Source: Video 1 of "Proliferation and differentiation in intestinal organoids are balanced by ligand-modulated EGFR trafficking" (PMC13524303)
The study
The authors grow mouse small intestinal organoids from single crypts in Matrigel, with or without EGFR ligands (EGF or epiregulin) in the medium. They measure crypt and villus growth and use fluorescent EGF to probe the EGFR available at the cell surface.

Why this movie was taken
Most labelled-EGF measurements in the paper are on fixed organoids, 30 min after adding the ligand. Here a living organoid crypt is followed by digital light-sheet microscopy. It was grown for 96 h in NR medium (Noggin and R-spondin 1, no added EGF), stained for 1 h with Hoechst and CellMask Green Actin Tracking stain, washed, then given 50 ng/ml EGF-647 (EGF labelled with Alexa Fluor 647). Left panel: EGF-647. Middle: Hoechst (DNA, nuclei). Right: CellMask. The panels appear in inverted greyscale, so darker means more signal. The printed clock runs from 1 to 52 min after ligand addition, about 1 min per frame. No scale is given.

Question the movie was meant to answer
Where is labelled EGF found in the crypt after it is added, and does its distribution change over time?

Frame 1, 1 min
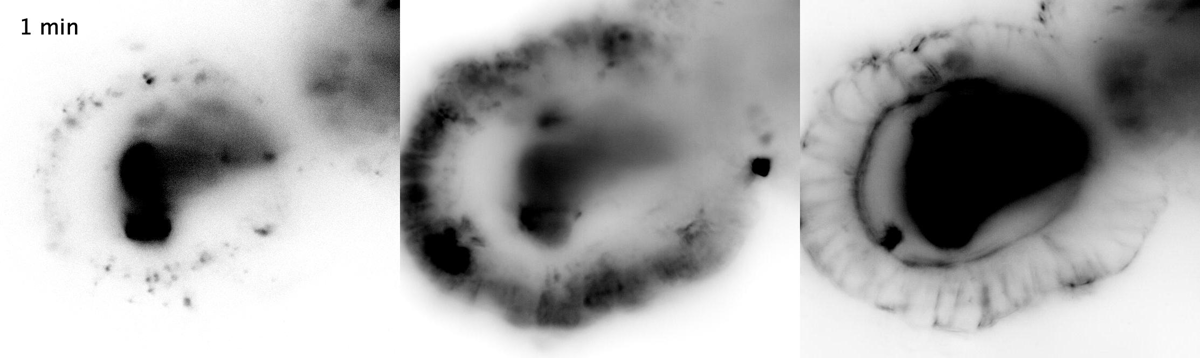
The organoid crypt is a closed, single-layered intestinal epithelium. Its cells rest their basal ends on Matrigel and face a sealed lumen with their apical ends. Hoechst shows the nuclei lined up near the outer, basal side, while CellMask traces the tall lateral membranes and a darker apical border. The dense lumen contents are probably shed, dying cells and debris, which take up dye strongly.

In gut epithelium, EGFR lies mostly on basolateral membranes, and tight junctions limit passage into the lumen. Added EGF should therefore reach receptors from outside, after crossing the gel. Binding normally dimerises and activates EGFR, then drives its endocytosis within minutes towards recycling or lysosomal degradation. After 96 h without added EGF, surface receptor has probably been spared ligand-driven loss, although the epithelium can make its own EGFR ligands.

At 1 min, the cells show no EGF-647 outline along basal or lateral membranes, so little ligand has visibly bound. The signal in the lumen and in scattered puncta, mostly in the apical half of the cells, is probably largely autofluorescence or dye bleed-through, since EGF would hardly have got there so soon. It serves as the baseline: new signal at basolateral membranes would indicate binding, and new puncta inside cells would suggest uptake.

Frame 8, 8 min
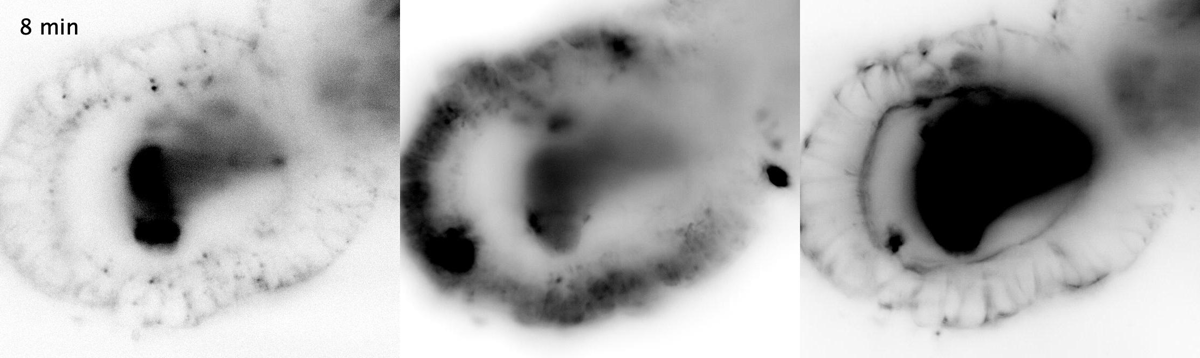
EGF has now reached the crypt cells and is binding along their basolateral surface. The basal edge begins to show faint EGF-647 at about 3 min. By 5 min the ligand outlines the basal edge and the lateral membranes around much of the crypt, matching the tall cell borders marked by CellMask. These membranes carry more signal than the gel outside, so cells are probably concentrating EGF on EGFR rather than just being bathed in it. The lag probably combines diffusion through Matrigel with binding time.

EGF-647 extends along the lateral membranes toward the apical side, which suggests that it moves between cells, while the lumen shows no clear gain; tight junctions would explain that.

By 8 min, the outlines look beaded and cells hold new small puncta near basal and lateral membranes. These may be clustered receptors or first endosomes, which this view cannot separate. Several of the original puncta have faded, as expected if they were not newly bound ligand, though bleaching or movement out of focus could contribute.

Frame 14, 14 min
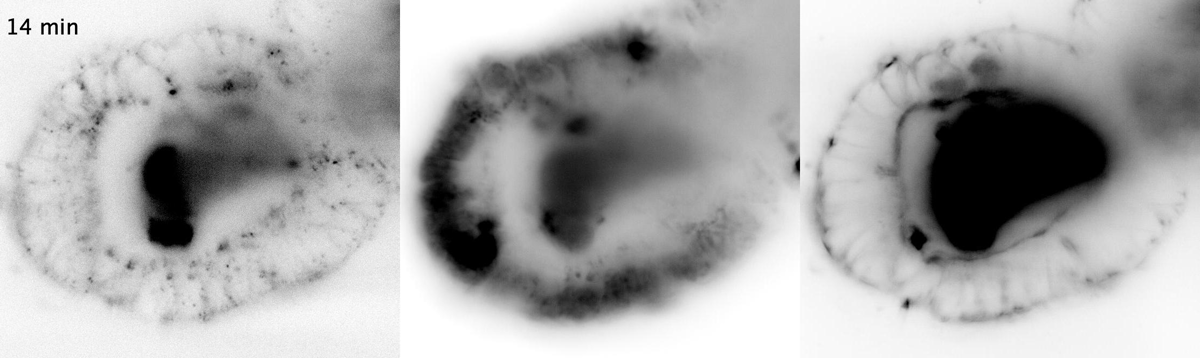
The crypt cells are now taking up EGF as well as binding it. EGF-647 still lines the basal edge and many lateral membranes, but from about 10 min puncta build up gradually within the epithelium. By 14 min they are spread through much of its height, with many in the cytoplasm between the basal nuclei and the apical border. Puncta away from the membrane lines best fit ligand-bound EGFR internalised into endosomes, which are known to form within minutes of binding.

The apical bias could reflect inward transport: in many columnar epithelia, microtubule minus ends lie apically, so dynein would carry endosomes that way. It could also reflect the space above the nuclei, and no single punctum can be followed from membrane to apex. Some apical spots predate binding, and the crypt tip drifts by about a quarter of its wall thickness, which may bring others into focus.

Persisting membrane outlines suggest that binding continues alongside uptake, as EGF-647 in the gel outside has roughly doubled since 8 min. The lumen space at the tip also reads higher, but so do the cell interiors beside it. Out-of-focus light from the cells would explain that without a leak, so EGF is probably still entering from the basolateral side.

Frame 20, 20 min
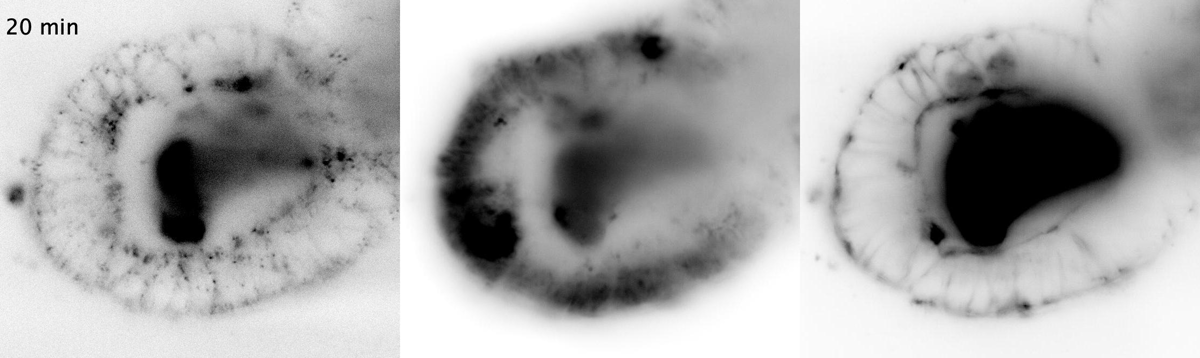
The crypt cells keep internalising EGF while their surface keeps binding it, and the internal pool is gaining on the surface pool. From about 16 to 20 min, EGF-647 puncta become denser below the apical border, forming a patchy band along the lower wall and a strong cluster in the upper crypt wall. The basal edge and lateral membranes stay outlined, so surface receptor is not visibly exhausted. New ligand arriving through the gel, where the signal is still climbing, and perhaps receptor recycling, could sustain it.

The gradual build-up fits endosomes collecting, and perhaps fusing, above the nuclei on their way to late endosomes or lysosomes, though no marker here identifies these compartments. The upper cluster needs caution: Hoechst shows puncta in nearly the same place, so some of its signal may be autofluorescent or dye-laden granules, and the crypt's drift may change the focus.

A round body in the gel just beyond the tip comes into view at about 15 min and strengthens steadily in EGF-647, with weak CellMask and hardly any Hoechst. It is probably cell debris that holds ligand or is drifting into focus, not crypt uptake.

The lumen space at the tip narrows and reads higher, most simply from light spreading out of the cells and contents beside it, so it gives no good evidence of uptake from the lumen.

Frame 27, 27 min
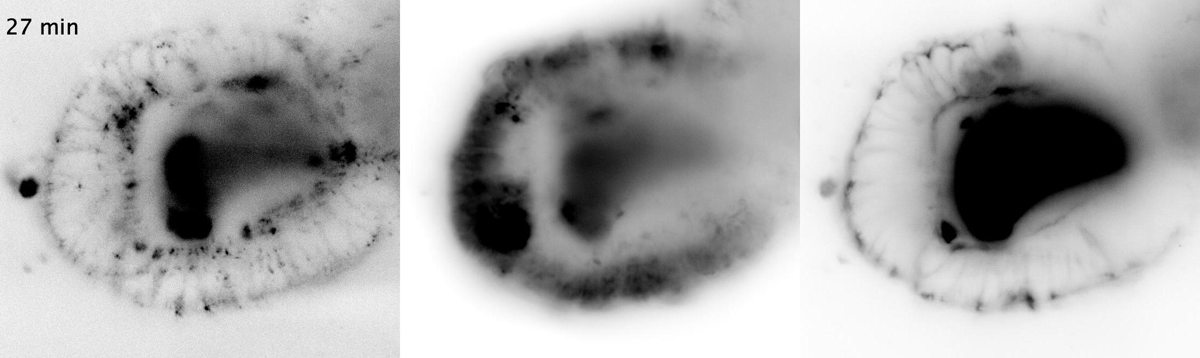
The crypt cells appear to be gathering internalised EGF into fewer, larger apical compartments. Between about 21 and 27 min, EGF-647 changes from many fine puncta spread through the epithelium to coarser ones below the apical border, clearest along the lower wall. Endosomes that fuse, cluster and mature would produce this. In one lung cancer line, labelled EGF also passes from small vesicles near the membrane to larger ones near the nucleus between 5 and 15 min (PMC2412912). Late endosomes and lysosomes are probable destinations here, but no marker identifies them.

The basal edge keeps its EGF outline and lateral membranes change little, becoming patchier, so binding still keeps pace with uptake and surface receptor is not visibly lost.

The upper-wall cluster still has Hoechst-positive granules close by, so it remains weak evidence for EGF cargo. The very Hoechst-rich cell area at the crypt base swells and then shrinks without a matching EGF change, which fits a focus shift. The tip wall has also drifted inward by over half its thickness since it came fully into view, halving the space between its apical border and the lumen contents. The higher EGF-647 reading in that squeezed space is therefore probably glow from both sides rather than ligand. The dense body outside the tip now saturates.

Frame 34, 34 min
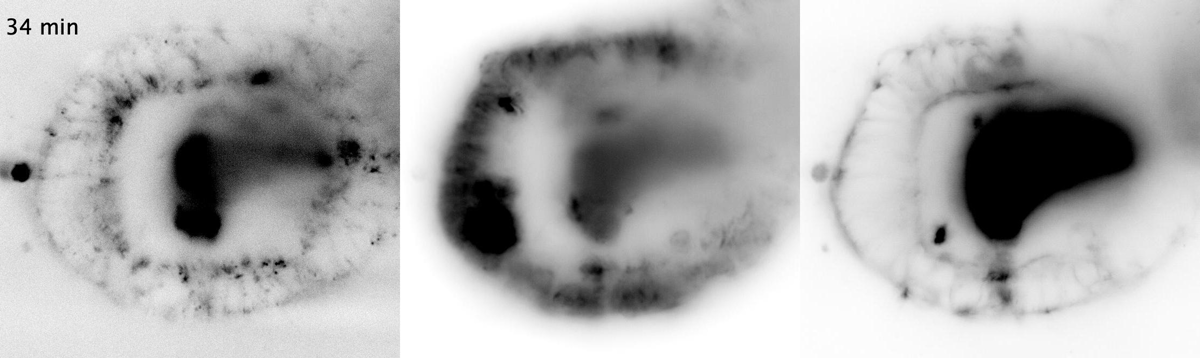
The crypt cells now hold much of their visible EGF-647 in apical compartments. Puncta that were clearest along the lower wall now form an interrupted band around the lumen, just below the apical border, and the lower wall's apical punctate signal has grown by about half since 27 min. The surface pool does not yet fall to match: the basal edge stays outlined, weakening slightly at most, and lateral membranes at the tip remain as faint, patchy lines. The apical shift so far is therefore mainly a build-up of internalised ligand, probably as endosomes mature and collect apically, while fresh binding still largely replaces what is taken in.

The lumen widens again: the tip's apical border moves away from the lumen contents, roughly doubling the space, while wall thickness falls by less than a tenth. Fluid secretion could do this, but so could a shifting optical section or the tip swinging back outward. The lower wall supports a shift, since its cells turn from tall to rounded profiles in CellMask and a dye-rich column appears there in Hoechst and CellMask at 33–34 min. As the space opens, its EGF-647 reading drops by about half, which supports glow as the source of the earlier rise and argues against substantial release into the lumen.

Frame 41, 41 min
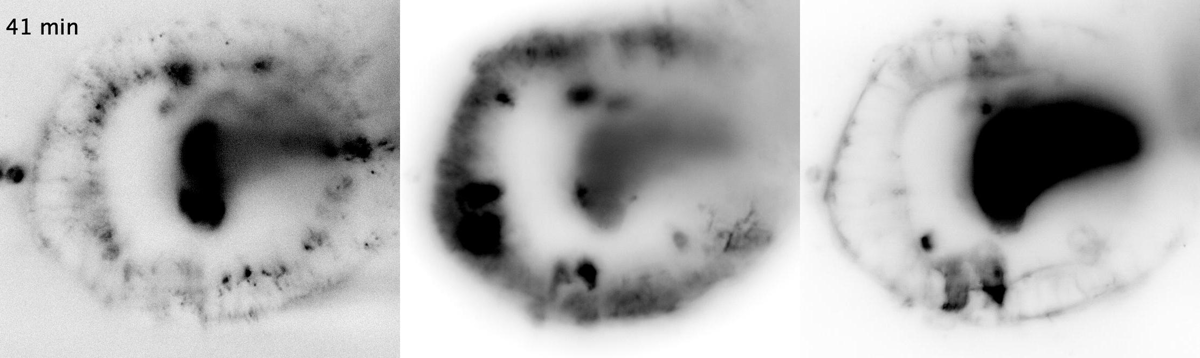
The crypt cells keep their EGF mainly in apical compartments, and the surface pool now begins to shrink. At the tip, the basal EGF-647 outline loses about a quarter of its contrast between 34 and 41 min and the lateral lines become faint and broken, although CellMask still shows tall cells there. The lower wall's basal outline holds better. Ligand in the gel is still rising slightly, so supply does not explain the loss; receptor being internalised faster than it returns would, though bleaching or focal drift could also thin the signal. Fewer, coarser puncta remain around the lumen, which fits continued endosome fusion and perhaps the first lysosomal degradation. The wide space beside the tip now reads close to the gel outside and below the cells, so the lumen has not visibly gained EGF.

In the lower wall, CellMask fills the dye-rich column. From about 39 min it also appears in a neighbouring cell and deepens through 41 min, while a compact Hoechst-rich body lies in the column. These may be damaged or dying cells whose membranes have become leaky, and such progressive filling makes focus shift alone less convincing, though drift continues. EGF-647 is diffuse there rather than punctate, so it probably reflects bleed-through or nonspecific entry, not receptor-mediated uptake. Puncta persist in the intact cells beside them.

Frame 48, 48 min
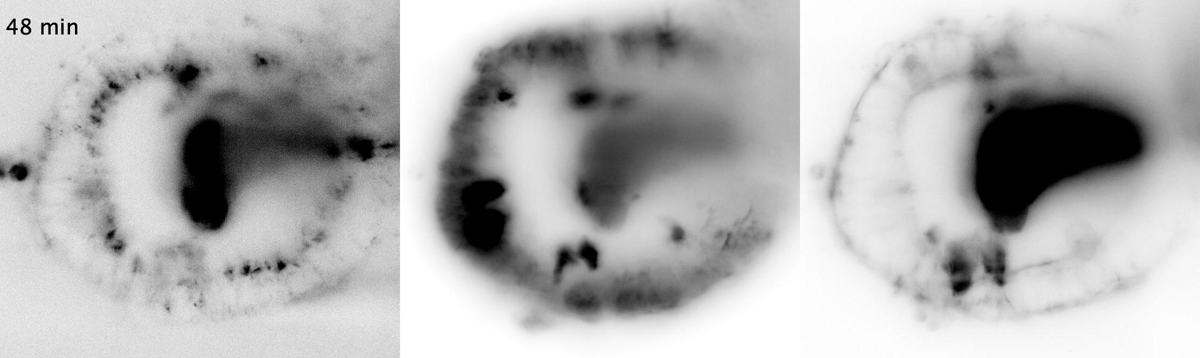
The crypt cells have largely settled into a steady distribution, with EGF mostly in apical compartments and a weaker basal outline that no longer clearly falls. EGF-647 puncta below the apical border persist at the tip and form a tighter row along the lower wall, while signal along its lateral membranes fades. This fits late endosomes or lysosomes holding cargo, with continued uptake roughly balanced by degradation or recycling, though puncta alone cannot show those rates. The wide lumen space stays close to the gel in signal.

The two damaged cells in the lower wall appear to be starting extrusion toward the lumen. The second Hoechst-rich body strengthens to a peak at about 45 min, consistent with chromatin condensing or dye entering. The first moves from level with its neighbours' apical border at 41 min to about a quarter of the wall's thickness beyond it by 48 min, and the second shifts the same way. The CellMask fill draws back from the basal side in both. In intact gut epithelium, neighbours rearrange their junctions to push a shed cell into the lumen (PMC9027054); here the pair is still attached, and focal drift could exaggerate the movement.

A Hoechst-positive bulge on the basal edge beside them gives way, from about 46 min, to a faint body just outside it, perhaps a basal fragment or an out-of-focus nucleus. EGF-647 stays diffuse in the damaged cells, so it should not be counted as endocytosis.

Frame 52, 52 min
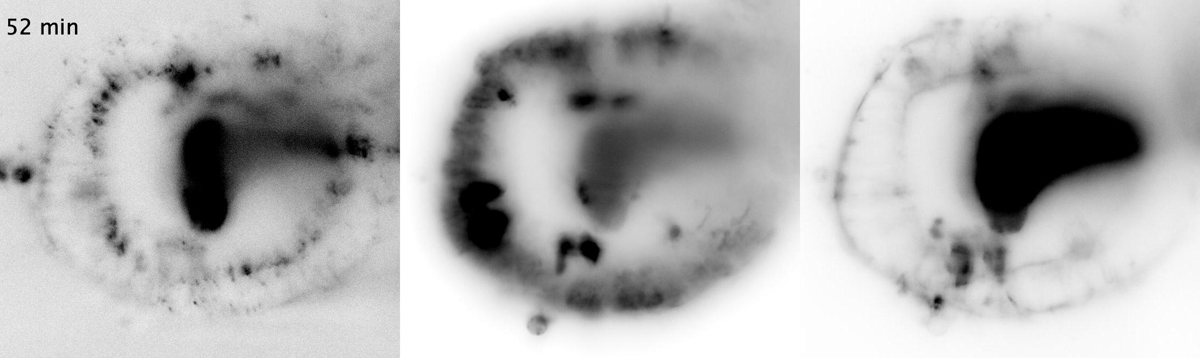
The crypt cells end the movie holding most of their visible EGF-647 in puncta below the apical border, with a basal outline still at roughly two-thirds of its peak contrast and little on lateral membranes. The lower-wall row weakens and looks finer by 52 min, which could reflect endosomes moving apart, cargo degradation or a focus shift. Overall, ligand bound basolaterally within minutes, then moved inside and collected apically, with no convincing gain in the lumen. The paper's 30 min fixed samples would therefore probably include much internalised EGF as well as a strong surface pool.

The two damaged cells continue toward the lumen: their Hoechst-rich bodies edge further past the neighbours' apical border, and the CellMask fill pales and withdraws further from the basal side, probably as contents are lost or leave focus. A thin rim of EGF-647 caps the pair on the lumen side. They are still attached when the movie ends, so extrusion is under way but incomplete.

Just outside the basal edge, the faint Hoechst object resolves into a small round body, clear of the wall, and CellMask-rich spots appear on the nearby basal edge. It lies where the edge bulged a few minutes earlier, so it may be a fragment shed basally, but its sharpening shows that focus changed too and the release itself is not resolved.

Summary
The crypt is a closed, single-layered epithelium that meets added EGF from its basal side, where polarised epithelia typically carry EGFR (PMC12052438). At 1 min its cells show only scattered puncta, probably background, since little ligand would have arrived. From about 3–5 min EGF-647 outlines basal and lateral membranes, so ligand has crossed the gel and is probably binding EGFR there. Puncta accumulate inside the cells from about 10 min and spread through the epithelium by 14 min, as expected for endocytosis. From 16 to 27 min they become coarser and concentrate below the apical border while the basal outline stays strong. By 34–41 min the apical pool dominates; only then does the basal outline weaken, and it ends at roughly two-thirds of its peak contrast, with lateral signal mostly lost. Cargo probably gathers in late endosomes or lysosomes, with uptake finally outpacing the return of receptor. Bleaching and drifting focus may add to the fading. From about 33 min, two lower-wall cells fill with CellMask, appear to be dying, and from about 41 min shift toward the lumen as if being extruded.

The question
The movie answers partly: clearly for the overall redistribution, less so for its mechanism. Labelled EGF appears first along basal and lateral membranes (absent at 1 min, clear by 5–8 min), then also in intracellular puncta (14 min), and finally mainly in puncta below the apical border (27, 41 and 52 min), with a reduced basal outline persisting. The lumen space at the tip reads higher while it is narrow, up to 27 min, but falls close to the gel level once it widens, so that rise was probably glow; the strong signal of the lumen contents could still hide a small gain. Single puncta cannot be followed from membrane to apex, no marker identifies endosomes or EGFR, and some puncta predate binding. The tip drifts by more than half its wall thickness. One drifting organoid without an unlabelled-EGF competition control cannot establish rates or receptor specificity.

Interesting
1. Surface EGF at the tip declines only after about 31–34 min, while ligand in the gel is still rising. Receptors may by then be internalised faster than they return, making the crypt temporarily less responsive. Moderate to low confidence, because focus and bleaching also act. Test with a second EGF pulse in another dye, surface EGFR staining and a blocked-endocytosis control.

2. Two neighbouring lower-wall cells fill with CellMask between about 33 and 41 min and hold compact Hoechst-rich bodies. From 41 to 52 min these bodies move past their neighbours' apical border and the CellMask fill withdraws from the basal side, then pales. Membrane damage, death and the start of extrusion are likely (moderate confidence), but the cause is unknown and could be light or dye toxicity. Test with a caspase reporter, an impermeant dye, whole-volume imaging and lower light or dye doses.

3. The space between the tip's apical border and the lumen contents halves by 27 min and then more than doubles by 41 min. EGF might alter fluid transport, but the reversal alongside the tip's inward and outward drift makes a shifting section or tissue movement more plausible. Low confidence. Test with whole-volume imaging, with and without EGF, plus inhibitors of CFTR or EGFR.

